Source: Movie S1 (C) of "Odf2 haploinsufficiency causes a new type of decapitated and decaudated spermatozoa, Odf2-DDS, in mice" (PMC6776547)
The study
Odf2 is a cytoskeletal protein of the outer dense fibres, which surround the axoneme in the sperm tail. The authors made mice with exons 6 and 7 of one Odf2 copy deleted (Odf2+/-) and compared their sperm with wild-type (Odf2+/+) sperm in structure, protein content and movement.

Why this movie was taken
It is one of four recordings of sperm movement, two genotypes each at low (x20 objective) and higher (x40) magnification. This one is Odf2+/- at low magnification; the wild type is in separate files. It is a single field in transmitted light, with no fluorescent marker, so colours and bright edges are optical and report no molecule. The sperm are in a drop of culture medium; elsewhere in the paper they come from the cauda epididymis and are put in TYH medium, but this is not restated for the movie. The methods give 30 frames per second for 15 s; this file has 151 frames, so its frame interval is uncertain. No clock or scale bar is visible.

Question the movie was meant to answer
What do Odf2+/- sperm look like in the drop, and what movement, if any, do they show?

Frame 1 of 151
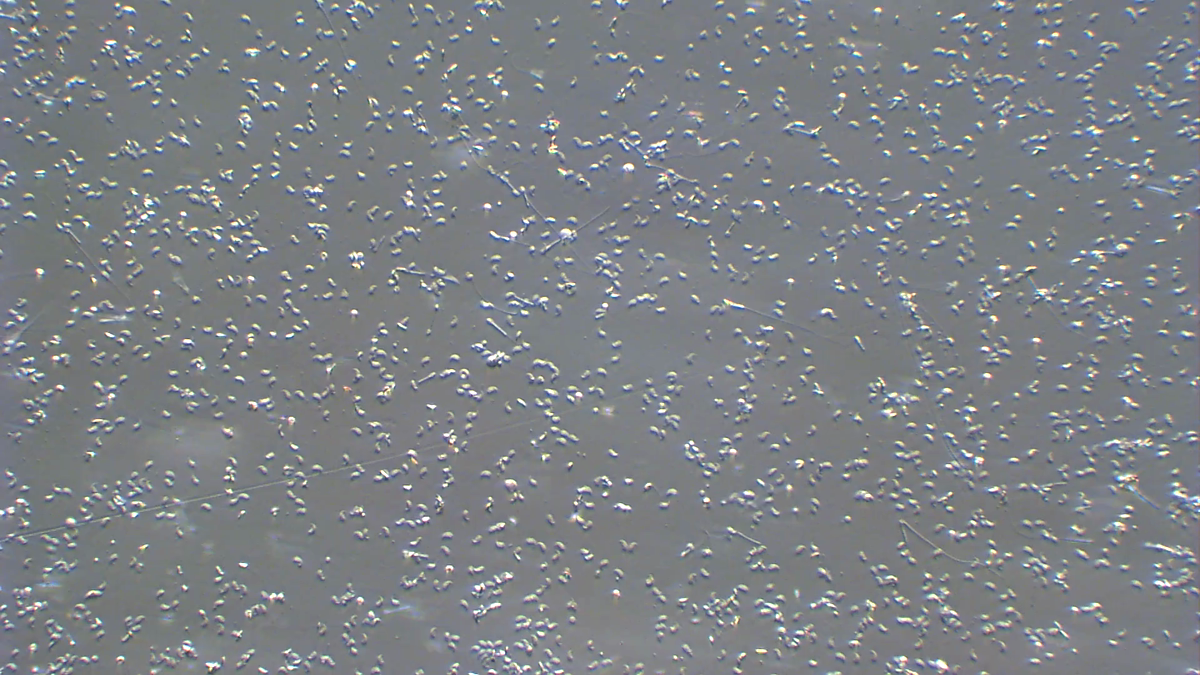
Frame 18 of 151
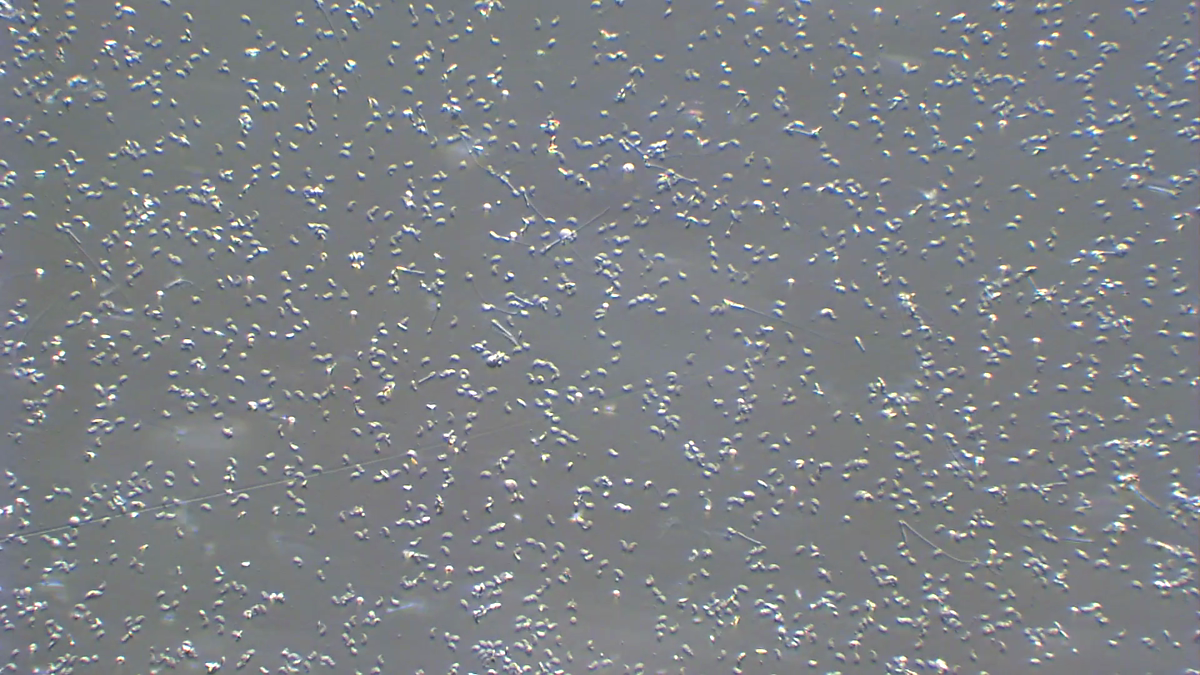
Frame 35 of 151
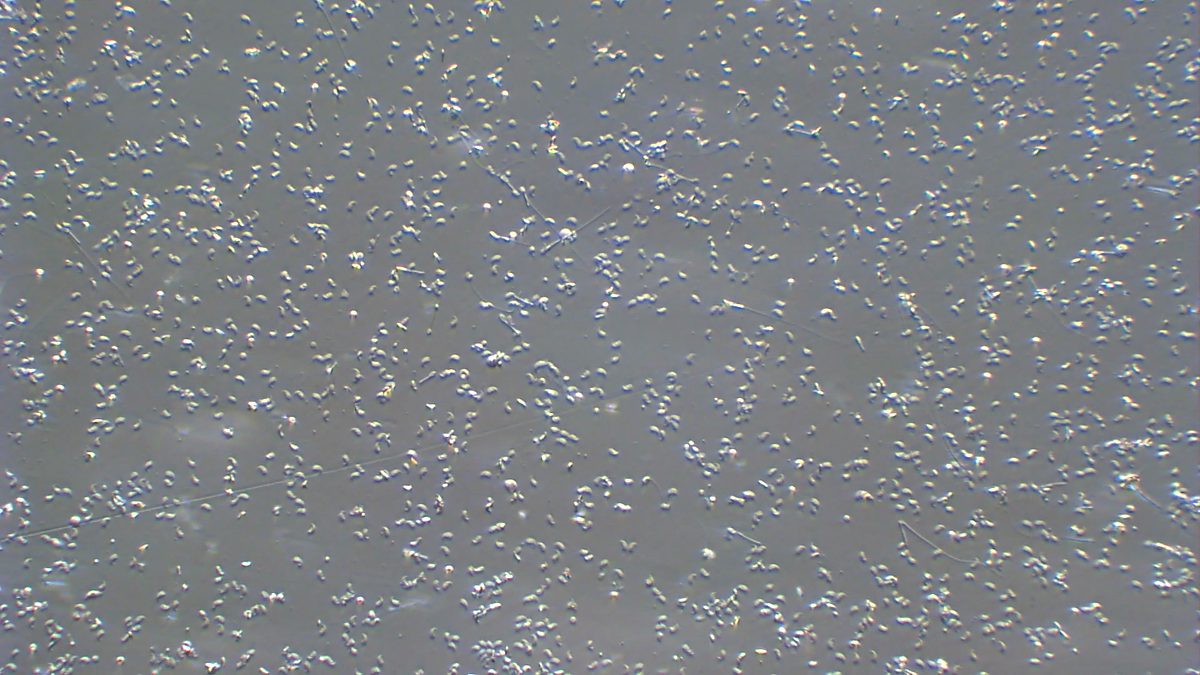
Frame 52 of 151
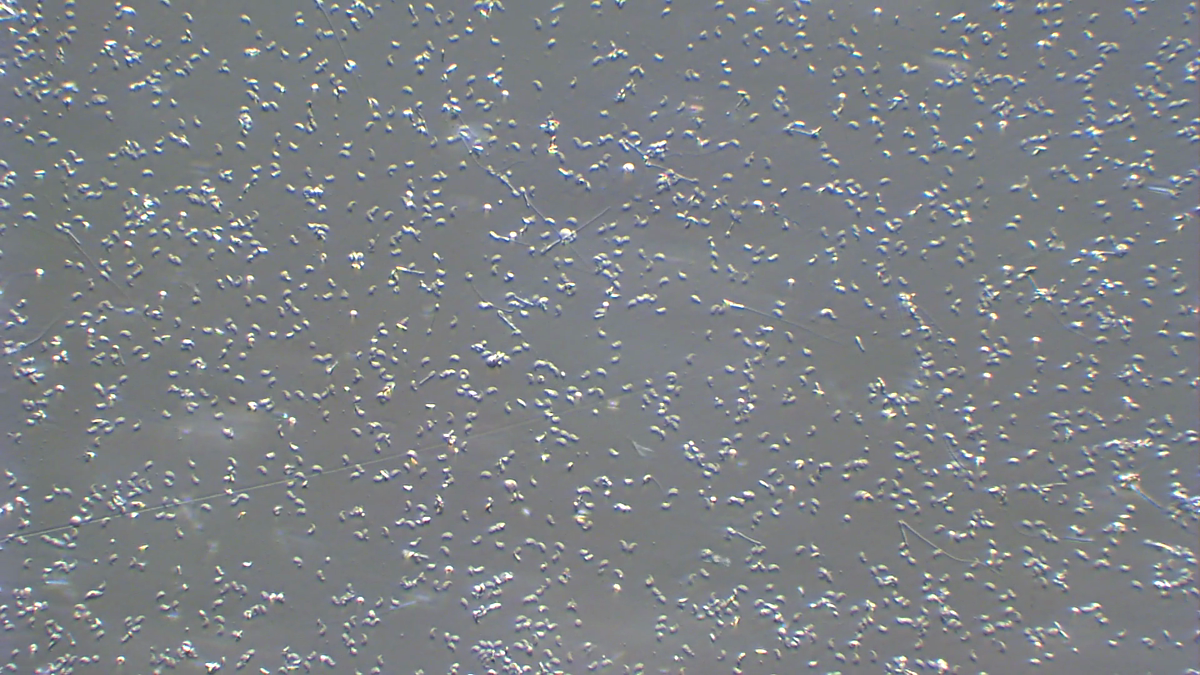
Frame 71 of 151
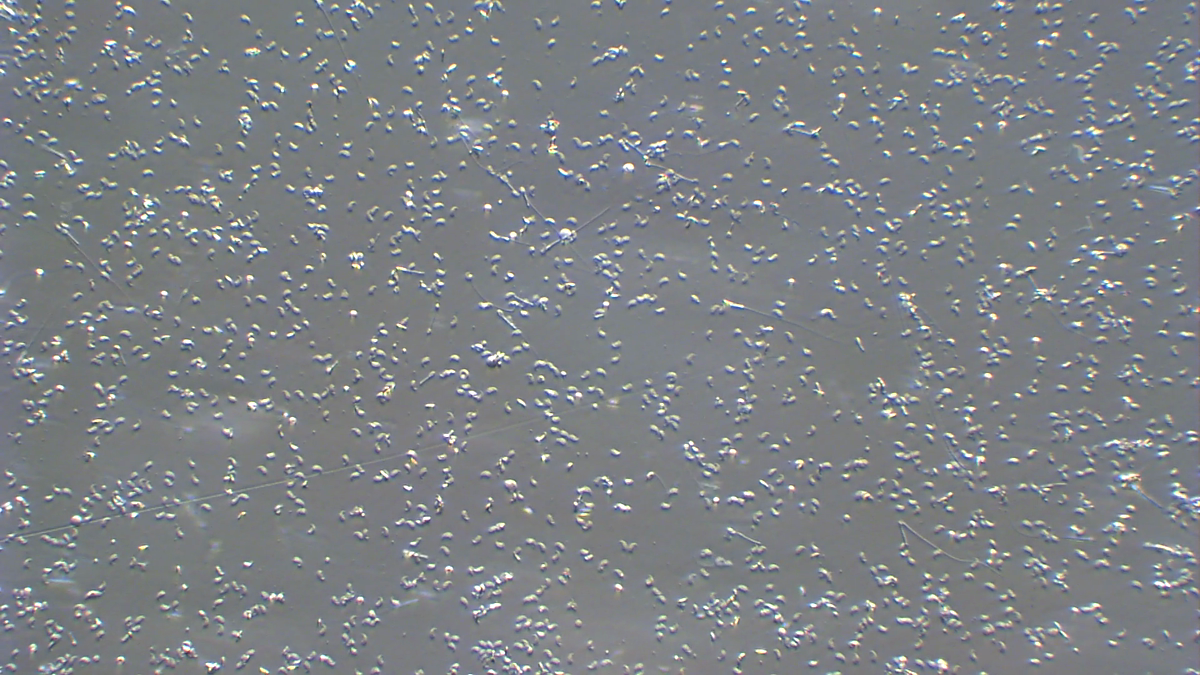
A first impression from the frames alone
A separated tail keeps an almost steady pace for the whole recording, contrary to the description of lethargic tails without forward motility. Seen in frames, from the notes: it gains roughly six to nine head lengths in each 17 to 19 frame interval, with its thick part leading and its curve alternating, and no head is seen. The authors' legend for the x40 film calls the tails lethargic and without significant forward motility. Established knowledge: headless mouse sperm tails can swim. Inference: at least in some Odf2+/- tails, the energy supply and the coordinated axonemal wave persist, and swimming direction is set by the tail without the head. The mixture of swimmers and still tails would then point to variation between cells, such as break position, membrane sealing or ATP, instead of a uniform motor defect.

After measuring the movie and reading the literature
One apparently headless mouse sperm tail swims forward
In sperm from Odf2+/- mice, one tail with no visible head swims forward across half the field for the whole recording, which the paper's words play down but its own motility graph allows, and headless tails that swim forward are already known from another mouse mutant.

Headlessness, true speed and the break site could not be tested in this file: there is no DNA dye, scale or clock, and the wild-type film gave no usable tracks for comparison. What follows concerns one tracked cell.

In Odf2+/- males most sperm come apart between neck and midpiece, giving immotile 'headnecks' and 'neckless tails' that the paper calls motile but lethargic, without significant forward motility. The first reader noticed a tail that crosses the field for the whole movie.

That observation holds for 1 object, of about six directed trails visible in the field. Heads stay put and drift is below one pixel. A path search started on the tail in frame 1, with a free end, follows it to the right side by frame 151, with signal in 148 of 151 frames; time-shuffled frames score about 40% lower. It gains 6.2 to 9.8 head lengths per interval and averages 4.7 pixels per frame. It is slower, 3.75, in frames 75 to 105, where it passes stationary heads. Within that stretch the tracker probably held on to a fixed head, as steps of 1.4 and then 7.4 pixels per frame show, so steadiness is shown on either side and inferred across it. An earlier mover used the same ground but had left, so a swap is unlikely.

Where the object can be made out, its front is a tapered streak without the crescent head of its neighbours. In some frames it cannot be made out, and its contrast overlaps that of heads. Headless is the best reading, at about 85%.

The interpretation is partly supported. Directed swimming implies energy and a coordinated wave in this cell. The conflict with the paper is mainly with its wording: Fig. 4 plots about 19% forward motility in Odf2+/- against about 62% in wild type, and draws a few long tracks. It does not say which cell types those are. The x40 Odf2+/- film also holds forward tracks, unclassified. The causes proposed for variation between tails are untested.

Speed is not recoverable: 15 s would mean 10 frames per second, the stated 30 would mean 5 s, and 56 of 150 frame steps are near-duplicates. Beat frequency is not resolved.

Forward swimming by headless mouse tails is already in print: most OAZ-t null tails moved straight ahead, and still swam after 15 hours. Only the break site could be new, and it was not checked on this cell. I score the finding low.

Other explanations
1) Intact or neck-fractured sperm with its head blurred or edge-on: about 10%. For: normal cells (0.3%) and motile neck-fractured cells exist in this genotype; contrast ranges overlap. Against: no crescent on the leading end in the sharper frames 3, 47, 54, 59 and 64, while heads nearby are crisp. Test needed: DNA dye; not possible here.
2) Identity swap: about 4%. For: poor localisation in frames 91-103. Against: the only other trail crossing this ground is an earlier mover, near (710,510) in frame 11 and (608,591) by frame 41, before the tail reaches x=700-800 in frames 70-95; the object is seen at 93, 96 and 103.
3) Flow or stage drift: about 1%. Against: heads stay put, drift under 0.7 px, movers go in different directions.
Cause of variation between tails (break position, membrane sealing, ATP): untested, no marker.

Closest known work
Nearest: PMC2763286 (opened at passages). OAZ-t null mouse sperm lose their heads in medium and 'most of the headless tails showed straight forward movement', with swimming kept after 15 h. Same: headless mouse tails swimming forward in TYH medium. Differs: gene, a weak head-tail junction, and most tails rather than 1 tracked here. Left as possibly new: only the break site (neck-midpiece), which is the source paper's finding and was not checked on this cell.
Others opened at passages: PMC5634783, Sun5-/- sperm 60% motile, mostly medium or slow; PMC11736427, Ccdc188 null acephalic sperm with reduced motility; PMC2894780, Odf2 gene-trap chimaeras, bent tails with abnormal motility; PMC9413908, men with headless sperm have lower semen motility values. The source paper cites patients with numerous motile acephalic sperm. Not opened: PMC8363609, PMC9499666 (abstract openings only).

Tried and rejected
A greedy tracker lost the tail at debris near (505,330) and was replaced by the global search. A combined script returned no output and was rerun lighter. Beat frequency: not resolved. Wild-type speed: no usable tracks from the dense, blurred field, so no ratio is claimed. 'Contrary to the paper' was narrowed because of Fig. 4A and E.

